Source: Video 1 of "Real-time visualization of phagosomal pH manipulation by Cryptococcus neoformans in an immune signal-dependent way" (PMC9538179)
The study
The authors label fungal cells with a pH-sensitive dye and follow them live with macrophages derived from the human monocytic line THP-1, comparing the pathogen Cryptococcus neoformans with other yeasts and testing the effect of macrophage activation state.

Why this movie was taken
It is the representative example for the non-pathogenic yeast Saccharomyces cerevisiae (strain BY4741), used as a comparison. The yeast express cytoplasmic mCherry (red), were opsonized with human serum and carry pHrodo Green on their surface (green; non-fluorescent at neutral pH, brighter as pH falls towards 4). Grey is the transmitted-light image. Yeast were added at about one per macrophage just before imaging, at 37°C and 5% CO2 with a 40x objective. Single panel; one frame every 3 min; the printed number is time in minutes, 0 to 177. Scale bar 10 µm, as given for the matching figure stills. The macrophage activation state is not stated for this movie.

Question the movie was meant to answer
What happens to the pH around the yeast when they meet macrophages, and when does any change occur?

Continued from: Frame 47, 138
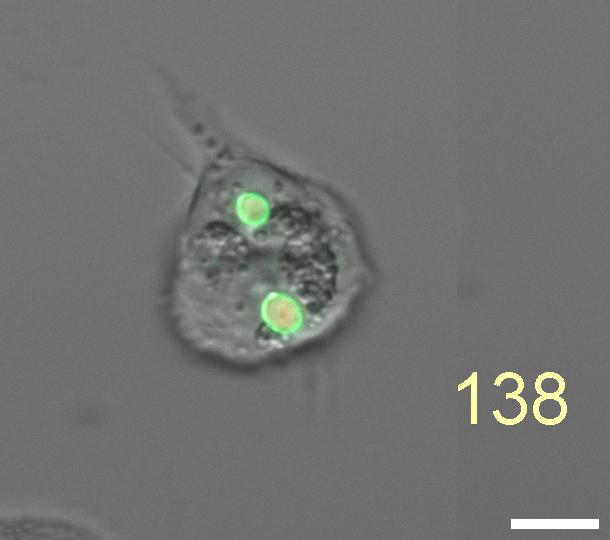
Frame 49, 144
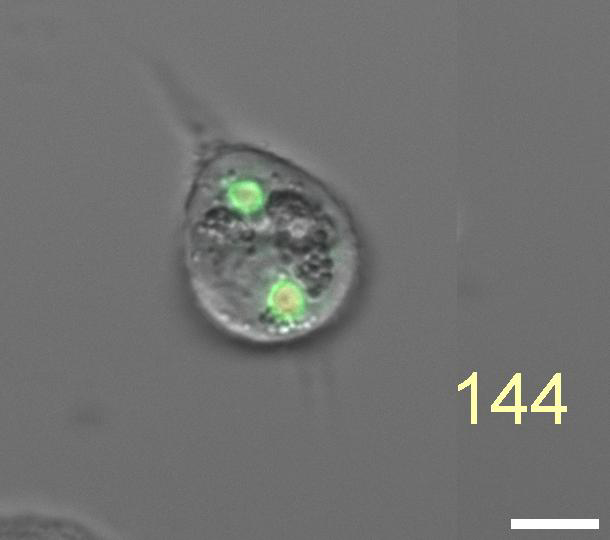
The macrophage rounds up again, so the slight re-spreading I noted at 138 min was short-lived. The pointed flank and most of the wrinkled margin are lost by 141 min. By 144 the body is a smooth teardrop, about 4 µm narrower, with its old front drawn back 2 to 3 µm and retraction fibres left ahead of it. Cortical actomyosin tension without new protrusion would explain this. The rear body edge shifts about 1 µm toward the still-attached tail, so the adhesions there probably act as an anchor the body is drawn to.

Both phagosomes move 1.5 to 2 µm the same way and stay about 12 µm apart, with the vesicle clusters alongside, so the interior again travels as a unit.

Both pHrodo rings remain bright, so the phagosomes stay acidic. Their softer outlines at 144 min probably reflect a depth change as the cell thickens, since the tail and its granules blur in the same frame and the first yeast's total signal hardly changes. The weak pHrodo signal elsewhere in the cytoplasm about doubles from 138 to 144 min; part may be blur, but some dye probably continues to move into other acidic compartments. Both yeast retain mCherry, with no visible lysis.

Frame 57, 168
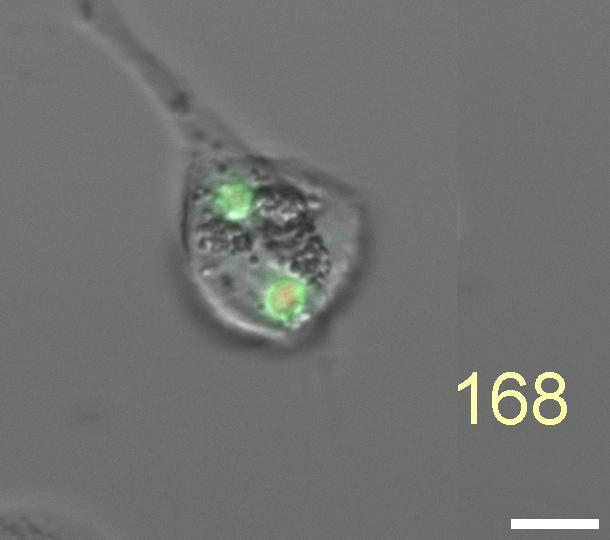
The macrophage moves granules outward along its tail, probably by microtubule transport or cytoplasmic flow along a still-attached process. The granules were already in the tail base before 144 min, when they blurred; back in focus at 147, they creep outward about 3 to 4 µm by 162, then the leading one moves roughly 6 µm by 165 and 7 µm more by 168. The tail thickens to about 3 µm and stretches beyond the field, so the outward flow I called unlikely at 123 min is now plain, at least for this period. The tail may be becoming a new protrusion, but the body does not follow, so the cell has not clearly reversed.

The body re-spreads on one flank, where ruffled margins end as an angular corner by 168 min. The older phagosome shifts only about 1 µm, the newer hardly at all.

Both phagosomes remain acidic. Their pHrodo rings are crisp at 147 to 150 min, then the older one blurs: its peak falls by about a third, but its total, including blurred light, by only about 6%, so depth change explains most of it and a modest pH rise cannot be excluded. Its yeast's mCherry core dims by about half, with no clear lysis. Weak pHrodo persists among the vesicles and along one flank, consistent with dye held in other acidic compartments.

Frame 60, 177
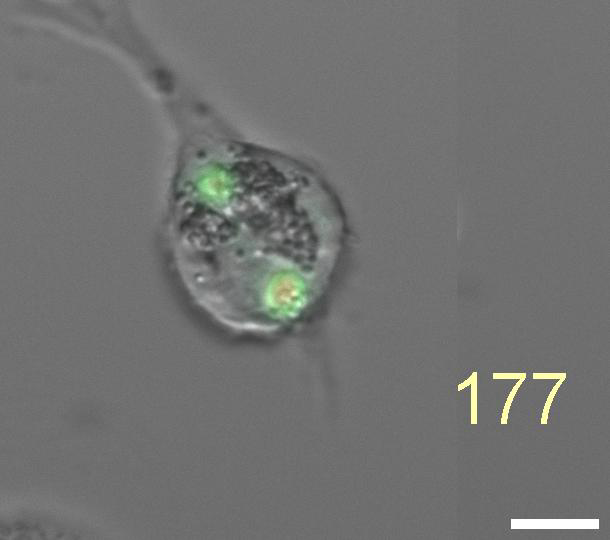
The macrophage may be reversing polarity: what I called a tail is behaving like a leading process. The process fans into a broad, curved sheet at its far end by 174 min, probably a lamella driven by actin assembly. The body loses its angular flank and smooths into a teardrop, while a long retraction fibre shows beyond the old front. The older phagosome and the granules in the process shift about 3 µm toward it, mostly by 174 min, then slow. The body's own edges move only 1 to 2 µm, no more than in earlier reshaping, and the newer phagosome barely moves, so the two separate by about 2 µm and true migration along the process is not yet shown.

Both phagosomes remain pHrodo-bright, about 132 and 87 min after their signals became clear, so acidity is sustained. The older ring stays soft and its total signal, including blurred light, slips about another 7%; depth change fits best, though a modest pH rise or dye loss cannot be excluded. Weak pHrodo still lies elsewhere in the cytoplasm, so some dye has probably spread to other acidic compartments. The older yeast's mCherry is faint while the newer yeast's is clear; neither shows obvious lysis or budding. In both, engulfment in projection preceded the first faint acidification by roughly 9 to 15 min.

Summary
A THP-1 macrophage finds, engulfs and acidifies two opsonized *S. cerevisiae* in sequence. Receptor-driven actin extension probably encloses each yeast, and V-ATPase pumping with endolysosome fusion probably acidifies the sealed phagosome; neither machinery is labelled. The macrophage polarises by 15 min, touches the first yeast at 18, surrounds it in projection by 24 and carries it inward by 33. pHrodo is at most a faint rim at 39, clear at 45, a nearly continuous ring at 48 and close to its plateau by 57 to 63. Still migrating, the macrophage surrounds a second yeast by 72 and moves it inward by 81; pHrodo is a trace at 81, faint at 84, clear by 87 to 90 and level from about 105. The macrophage then loses its persistent front, contracts and flickers with ruffles. From about 132 min weak pHrodo patches appear elsewhere in its cytoplasm. Granules already in its old tail creep outward from 147 and faster after 162, and the tail fans out by 174, perhaps as polarity reverses. Both phagosomes remain pHrodo-positive to 177, though more diffuse, mainly from depth changes. mCherry persists without obvious lysis.

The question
The movie answers this clearly for direction and timing, but only partly for pH itself. The compartment around each yeast acidifies after engulfment, not on contact. The first yeast is dark at 18, 24 and 33 min, faint at 39 and clear at 45: about 15 and 21 min after being surrounded. The second is dark at 72 to 78, a trace at 81, faint at 84 and clear by 87 to 90: about 9 to 12 and 15 to 18 min. Each signal then levels off within about 25 min of its first trace. Free yeast stay dark, so the medium did not acidify. In mouse peritoneal macrophages, *S. cerevisiae* phagosomes became LysoTracker-positive a median of 2 min after full enclosure (PMC9589029), so this macrophage is slower, its phagosomes sealed later than they look, or the probes differ. Limits are 3 min sampling, no marker of sealing, no pH calibration, a partly saturated display, and two yeast in one macrophage of unstated activation state. Late signal softening prevents a firm claim of constant pH.

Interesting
First, both yeast move inward before pHrodo clearly appears, so transport may help deliver phagosomes to lysosomes; dynein does carry maturing phagosomes toward microtubule minus ends in other systems (PMC4752818). The order is clear in both cases; causation is a guess. Inhibiting dynein or depolymerising microtubules, with LAMP1 and membrane-sealing markers, would test whether acidification is delayed.

Second, pHrodo appears outside the two phagosomes from about 132 min, while the companion *C. neoformans* movie with two comparably bright phagosomes shows none. Dye-bearing wall material may leave by phagosome fission into other acidic compartments, as in phagosome resolution (PMC7984381); autofluorescence is less likely. The signal is clear, its identity uncertain. Lysosome markers, unlabelled yeast and a pH-insensitive wall dye would test it. Meanwhile the older yeast's mCherry falls to roughly a third of its pre-acidification level. Free yeast did not fade over the first 60 min, so general bleaching is unlikely then, but overlap, depth and early proteolysis remain open; z-stacks, protease inhibition and viability plating would distinguish them.

Third, the macrophage loses directed migration after its second uptake and may later reverse. Phagocytic load, membrane consumption or simply random turning could explain this. The shape change is clear, the reversal possible, the link to uptake weak. Tracking many cells with zero, one or two yeast, with actin and microtubule reporters, would test it.

